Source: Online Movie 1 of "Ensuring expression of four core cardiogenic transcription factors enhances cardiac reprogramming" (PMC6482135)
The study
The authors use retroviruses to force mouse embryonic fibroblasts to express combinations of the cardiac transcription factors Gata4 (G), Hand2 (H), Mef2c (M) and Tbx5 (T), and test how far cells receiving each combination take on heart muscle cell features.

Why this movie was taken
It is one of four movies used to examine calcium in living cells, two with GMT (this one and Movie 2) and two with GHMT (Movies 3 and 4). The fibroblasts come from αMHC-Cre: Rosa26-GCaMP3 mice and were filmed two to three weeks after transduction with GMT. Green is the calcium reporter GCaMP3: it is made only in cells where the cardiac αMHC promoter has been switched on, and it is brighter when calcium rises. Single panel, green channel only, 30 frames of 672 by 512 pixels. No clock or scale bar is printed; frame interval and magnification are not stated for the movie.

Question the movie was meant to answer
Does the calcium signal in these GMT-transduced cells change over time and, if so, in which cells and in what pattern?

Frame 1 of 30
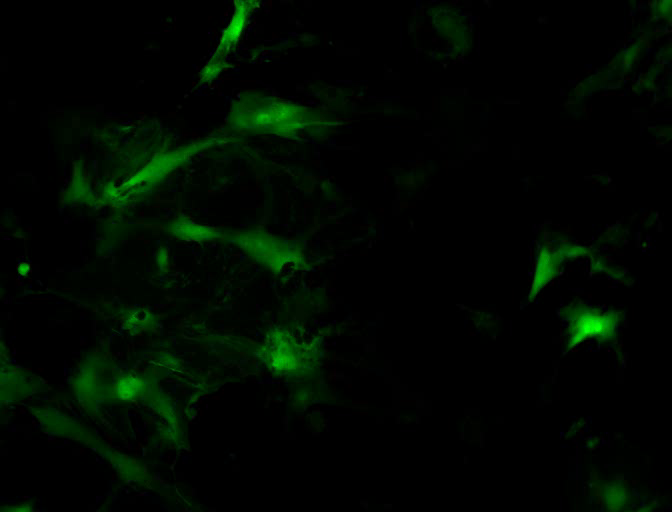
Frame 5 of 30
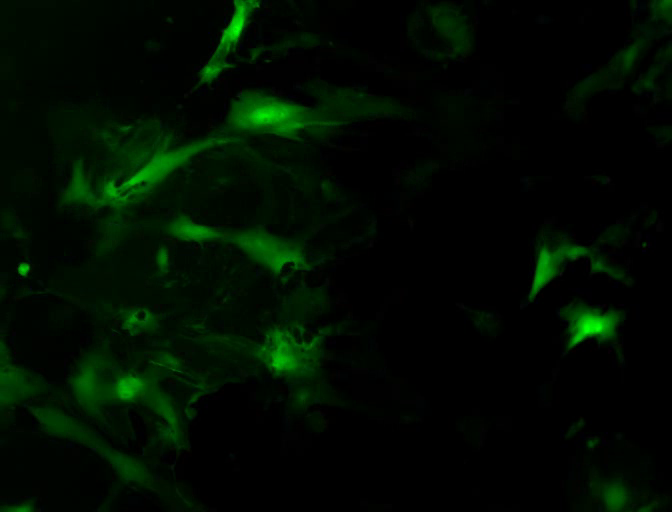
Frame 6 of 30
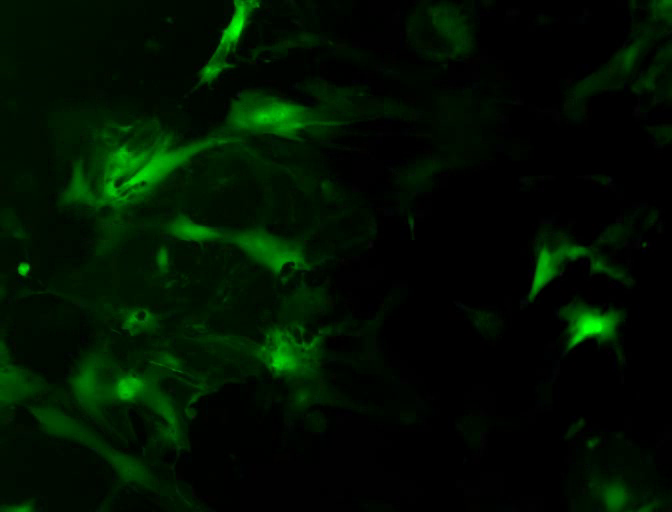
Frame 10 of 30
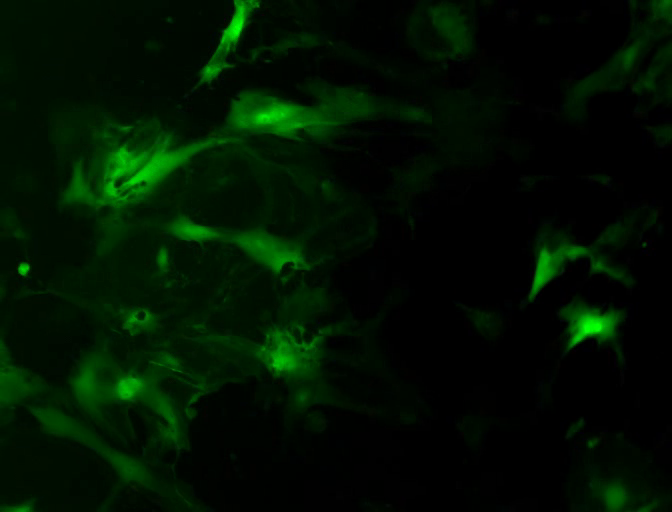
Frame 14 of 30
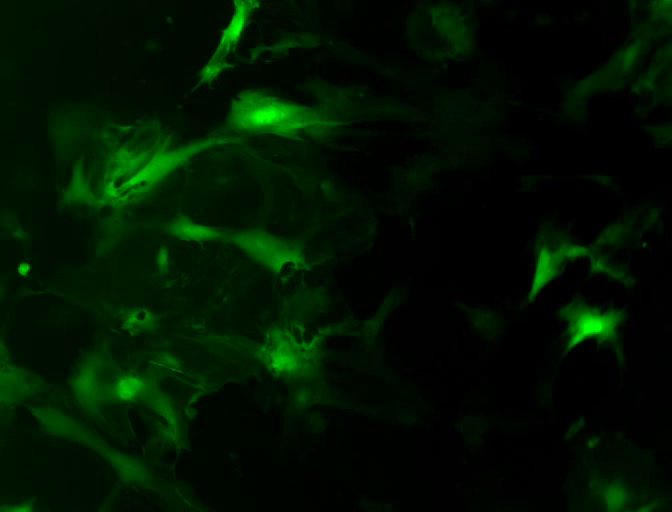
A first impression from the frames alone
Cells that are out of phase all speed up over the same movie. Frames show: the tapering neighbour peaks at frames 4, 11, 16, 21, 25 and 28 (gaps 7, 5, 5, 4, 3). The diffuse cell rises at 4, 14, 22, 26 and 28 (gaps 10, 8, 4, 2). The thin cell goes from mostly four-frame to steady three-frame gaps. Their phases stay unrelated. Inference: a factor common to the dish, such as excitation light, temperature or a recent medium change, may set how often cells release, while each cell keeps its own trigger. A shared change in rate without shared timing is not explained by the background, and it could mean the measured frequency depends on when in the recording it is read. The ragged cell (8, 14, 19, 23, 30) breaks the trend at its last gap, so the effect is not universal.

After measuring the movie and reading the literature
One cell quickens; no shared speed-up shown
In this short film of heart-like cells made from fibroblasts, calcium flashes come closer together in one of eight measured sites, and a shared speed-up across the field is not shown, though a mild one would be too small to detect here.

Several reprogrammed cells in this GMT field flash with the calcium reporter. The first reader proposed that cells with unrelated timing all speed up, as if something common to the dish set their rate. The cause cannot be tested: no clock, light or temperature record comes with the movie. I tested whether the shared trend exists.

The flashes are real. After background correction the listed peak frames reappear, without stage drift and with nearly steady display gain. One of eight curated sites, the tapering cell, shortens its gaps on its own test: 7,5,5,4,3 frames, p=0.017, about 0.11 after allowing for seven cells examined.

The diffuse cell's series 10,8,4,2 omits two smaller flashes at frames 16 and 18, which share its footprint and exceed control frames; frame 16 is visible by eye. Restoring both gives 10,2,2,4,4,2 and p=0.36. The thin cell's change is not distinguishable from none, and the ragged cell has no trend.

Evidence against my reading must be stated. Six of eight sites lean towards shortening and none the other way; the pooled test is borderline (p=0.052, or 0.036 if one weak flash is dropped). Without the tapering cell it is 0.18. Power is low for mild effects: 0.23 for a 14% shortening and 0.42 for 25%, against 0.97 for 55%. A mild common drift therefore stays possible. Yet automated counts are even, 37 flashes early and 38 late. Fitted changes scatter from strong shortening to slight lengthening, which one clock distortion would not give. None of three other calcium movies repeats it robustly: Movies 2 and 4 show no trend; Movie 3 leans towards shortening at some peak thresholds and not at the strictest.

The tapering cell's late troughs stand higher than overlapping flashes of the earlier shape predict, for example 10.2 against 1.6 at frame 27. Rising resting calcium is one reading; slower decay, a missed flash or neighbouring light are others. Raised basal calcium accompanied faster waves in drug-treated adult myocytes (PMC3857829), but nothing here tests that link. The bright neighbour is clipped from frame 13.

The source paper counts flashing cells (Fig 4E) and gives no calcium traces or intervals in the text, Methods or supplement read. The nearest opened paper, PMC4579788, shows rates differing between induced cells and changing with drugs. What remains new is at most one cell quickening in one short recording.

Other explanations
1. Field-wide change in rate (light, temperature, medium): ~0.12. For: 6 of 8 negative, borderline pooled p; mild change undetectable. Against: fitted 25-frame interval ratios scatter widely (taper 0.37, diffuse with small flashes 0.27, spot 0.73, broad 0.82, thin 0.86, right diffuse 0.94, process 1.10 or 0.17 depending on one weak flash, ragged 1.14); Movies 2 and 4 show none. Irregular cells make these ratios imprecise; differing sensitivity is not excluded.
2. Cell-level calcium loading in taper (perhaps mid and broad): ~0.15. For: late troughs exceed what crowded flashes of the earlier shape add up to: frame 24 observed 11.7 against -0.6 predicted, 26: 7.8/3.9, 27: 10.2/1.6, 29: 17.1/3.6, 30: 19.9/-5.8. This goes against my first view that crowding alone explains them. Against: slower decay, a missed flash at 30, neighbour light or nonlinear display would also do it; frame 22 is below prediction (2.2/3.6); broad is clipped; no ratio dye.
3. Uneven frame spacing as sole cause: ~0.04. For: no clock; background jumps at 4-6 and 28-29. Against: a common warp must shorten all alike; taper and ragged differ beyond half-frame error.
4. Display or background rescaling creating peaks: ~0.02. Peaks survive correction and differ between cells.

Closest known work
Nearest opened: PMC4579788 (passages): induced cardiac cells from fibroblasts with action-potential frequency differing between cells; calcium-transient frequency lowered by nifedipine, raised by isoproterenol. Same: rates vary between cells and can change. Differs: drug-driven; no untreated within-recording trend in the passages read.
PMC3935923 (passages): GCaMP5 induced cardiac cells in 10 s movies, used to count active cells.
PMC3857829 (passages): adult mouse myocytes; 100 nM FCCP raised basal calcium (F/F0 1 to 1.26) and wave frequency (23.3 to 57.6 per min). A possible mechanism for taper only; drug-driven.
PMC9541716 (passages): beat intervals in mouse cardiomyocyte cultures vary with fractal statistics, so short apparent trends are unsurprising (inference).
PMC7058634 (passages): oscillator theory. PMC8446431 (passages): no light-induced rate change found there.
Left as new: at most one cell's shortening intervals in one recording. Searches for recording-time acceleration found no direct match.

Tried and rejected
Stage drift (none); gain change making peaks (rejected); single clock warp (unlikely); flash crowding as the whole cause of taper's raised troughs (did not fit); same-frame coincidence of the reader's four cells (0-2 shared frames per pair, 0.8-1.8 expected, a check: no evident phase-locking, few events). Automated detection at nine thresholds in four movies depends on threshold; sites there were not checked for cell identity and some are not independent, so its p values are exploratory. A check returned nothing and was rerun as a check. Positive controls: the pipeline recovers taper's visible shortening and simulated strong common shortening.

